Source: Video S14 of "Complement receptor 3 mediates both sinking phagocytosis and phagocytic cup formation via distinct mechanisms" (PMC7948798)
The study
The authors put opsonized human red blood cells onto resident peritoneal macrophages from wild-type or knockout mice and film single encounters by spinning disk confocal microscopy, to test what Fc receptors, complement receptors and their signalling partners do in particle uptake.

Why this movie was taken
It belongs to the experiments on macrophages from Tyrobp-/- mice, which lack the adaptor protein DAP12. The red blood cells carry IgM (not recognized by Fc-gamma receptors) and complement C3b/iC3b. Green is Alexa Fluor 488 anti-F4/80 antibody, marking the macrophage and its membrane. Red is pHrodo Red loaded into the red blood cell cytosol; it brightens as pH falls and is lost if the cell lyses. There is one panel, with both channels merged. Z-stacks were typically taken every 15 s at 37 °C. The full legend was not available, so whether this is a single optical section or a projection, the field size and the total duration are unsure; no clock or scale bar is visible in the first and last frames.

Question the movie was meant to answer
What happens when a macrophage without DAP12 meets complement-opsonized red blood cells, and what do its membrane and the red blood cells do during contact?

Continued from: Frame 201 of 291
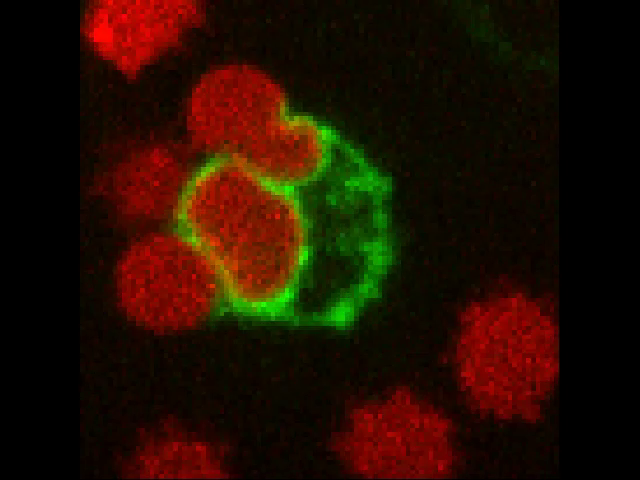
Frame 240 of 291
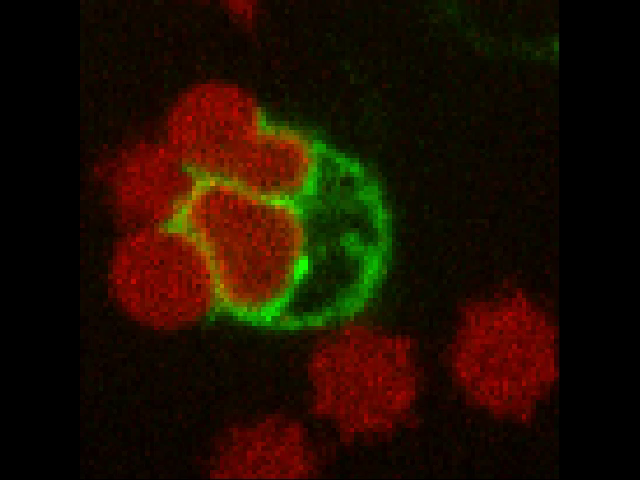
The DAP12-deficient macrophage keeps taking in the second red blood cell by sinking it through the cup mouth more than by climbing over it. The prey's embedded lobe lengthens while its free lobe shrinks slightly, so the embedded share grows from under a third to a little over a third of the section. Their combined area hardly changes, as expected if contents pass from one lobe to the other. The lip creeps outward only a little and stays close to the neck, leaving the free lobe mostly bare. The neck remains about half a red cell wide with pHrodo continuous across it, which makes swallowing whole look likelier than biting in two. By the end a thin F4/80-labelled process also reaches along the prey's other side, probably an opposing lip, and another wedges between the outer and lower red cells.

Meanwhile the macrophage's far rim loses its thick knobs and becomes smooth and round. In other phagocytes, unfolding surface membrane feeds cup growth and raises tension; that may be happening here.

The enclosed first prey becomes pear-shaped as the lower cell keeps denting it, and a compact F4/80-rich patch builds on its inner border, perhaps folded membrane. Its pHrodo still does not brighten. A new crenated red cell drifts to the rim and meets it at a spike, without smoothing or a cup.

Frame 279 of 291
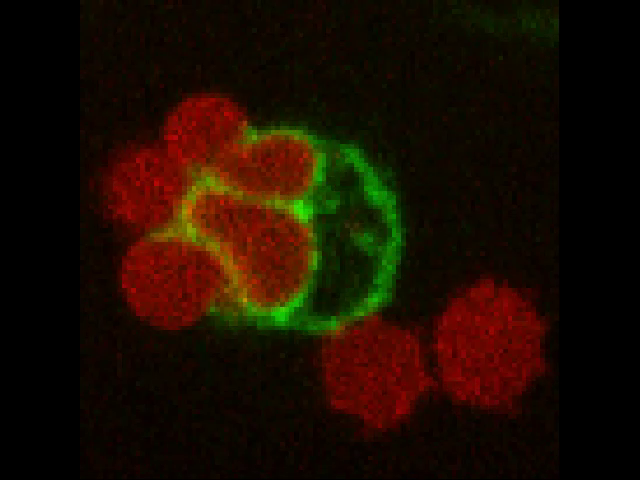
The DAP12-deficient macrophage moves more of the second red blood cell inward through a neck that stays open. The embedded lobe swells while the free lobe shrinks, and by the end it makes up nearly half of the prey's section, so contents probably keep passing through, drawn by pull on CR3–iC3b bonds and perhaps squeezed by a contractile rim. The neck looks narrower near mid-interval, when the embedded lobe appears almost ringed by F4/80, but it widens again at the next imaging step, so that was either a brief squeeze or a change in focal height. It ends only slightly narrower than it began, with F4/80-labelled lips on both sides. pHrodo in the neck remains almost as strong as in the lobes, so there is no sign of cutting.

Late on, the process wedged between the outer and lower cells lengthens over the lower cell's flank, and hazy F4/80 persists at its opposite edge, perhaps a shallow cup. That cell presses the enclosed prey into a waisted shape. The bright patch on the phagosome's inner border fades, favouring a transient fold.

The newest crenated cell meets the rim over a front that varies as it moves in and out of section; it stays spiky and no cup forms, so adhesion is uncertain. The first prey's pHrodo still does not brighten.

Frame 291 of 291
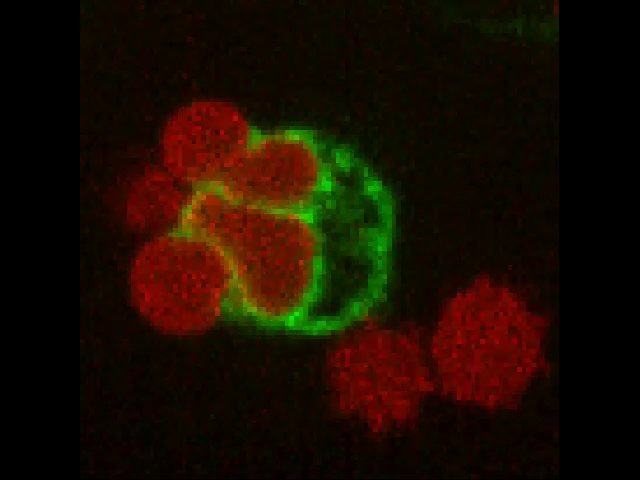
The DAP12-deficient macrophage ends the movie with one red blood cell enclosed and a second held about halfway in. The second prey's two lobes barely change size, but this last interval spans only about a minute, and inward transfer had been slow, so a pause and a true stall cannot be told apart. pHrodo still fills the neck between flanking F4/80-labelled lips. Pull through CR3–iC3b bonds and contraction at the rim may be working against the red cell's resistance; neither full swallowing nor cutting is reached.

The process over the lower cell retracts early to a stub, so it was a probing lip rather than a growing cup; that cell stays attached and keeps the enclosed prey narrowed toward its outer end. The newest crenated cell now meets the rim at little more than its spikes, although a focal shift may contribute.

The enclosed prey's pHrodo never clearly brightens, leaving phagosome acidification unshown. This encounter indicates that DAP12 is dispensable for capture, cup formation and apparent engulfment, and that uptake without it can also proceed by sinking, but one macrophage cannot show whether its loss alters efficiency.

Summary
Complement-coated red blood cells probably bind CR3 on the macrophage, and the actin beneath it likely pushes and pulls membrane around them. Each imaging step is shown for three frames, so at 15 s per step the movie covers about 24 min. The DAP12-deficient macrophage ruffled before contact, then touched its first prey at frames 24–30 (2–2.5 min). The bound red cell lost its spikes by frames 48–51. A shallow F4/80-rich cup formed by frame 54 (4.5 min), and one dominant lip swept around the prey, which was squeezed at the rim. The prey was surrounded in this section by frame 90 (7.5 min) and stayed enclosed. From about frame 123 (10 min) the macrophage cupped a second red cell, and it later held another on its flank. A thin lip climbed the second prey until frame 186, then drew back as the prey sank inward, making an hourglass by frame 198 (16.5 min). Its inner lobe grew from about a quarter to nearly half of the section by the end, without completing uptake. No red cell visibly lysed, and the enclosed one showed no sustained pHrodo rise relative to a free cell.

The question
The movie answers partly. A macrophage without DAP12 can capture complement-opsonized red cells, form cups and apparently engulf one: contact appears at frames 24–42, the cup at 54, one-sided wrapping at 78–84, and an encircling F4/80 border at 90–108. Its membrane ruffles, extends lips and constricts prey, while bound red cells become smooth and deform (51, 57, 78, 198–291). The second prey enters mainly by sinking. This fits a published account that either DAP12 or the Fc receptor gamma chain can support complement cups, and that losing DAP12 or Syk increases sinking (PMC8191298). Sealing, scission and acidification are unproven, because the cup could be open outside the section and pHrodo did not rise. One macrophage, without a matched wild-type or CR3-deficient comparison, cannot show whether DAP12 loss changes rate or efficiency, or prove that CR3 mediates binding.

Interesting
Contact smooths crenated red cells, while free neighbours stay spiky (frames 51, 135, 291). An outer cell partly rounded during contact and looked spiky again after it (150–201), so the change may be reversible. Adhesion may raise membrane tension, remove membrane or cause swelling. I am fairly sure of the association, but not the cause. Measure red-cell volume and surface area in 3D, with CR3 blocked or actin inhibited.

One macrophage uses two modes: a lip wraps the first prey, but the second sinks through a neck about half a red cell wide (186–291). In Video S13 of the same study, whose genotype I could not confirm, hourglass prey went on to be enclosed within about 5–9 min, so this one, about 8 min old, may simply be unfinished. I am fairly sure of the lip's retreat; why the mode changes is a guess, perhaps crowding by the first phagosome or a limited membrane reserve. Image actin and myosin II, inhibit myosin, and label the red-cell membrane.

The enclosed prey shows no sustained pHrodo rise for about 17 min, while it and free cells both dim by roughly half from bleaching. A Syk-deficient recording (Video S9) likewise shows no clear rise within minutes of enclosure, so this need not reflect DAP12 loss. Acidification may be delayed, the phagosome may be unsealed, or haemoglobin buffering may hide it. Add a pH-insensitive reference dye, an outside-only antibody pulse and LAMP1, in both genotypes.

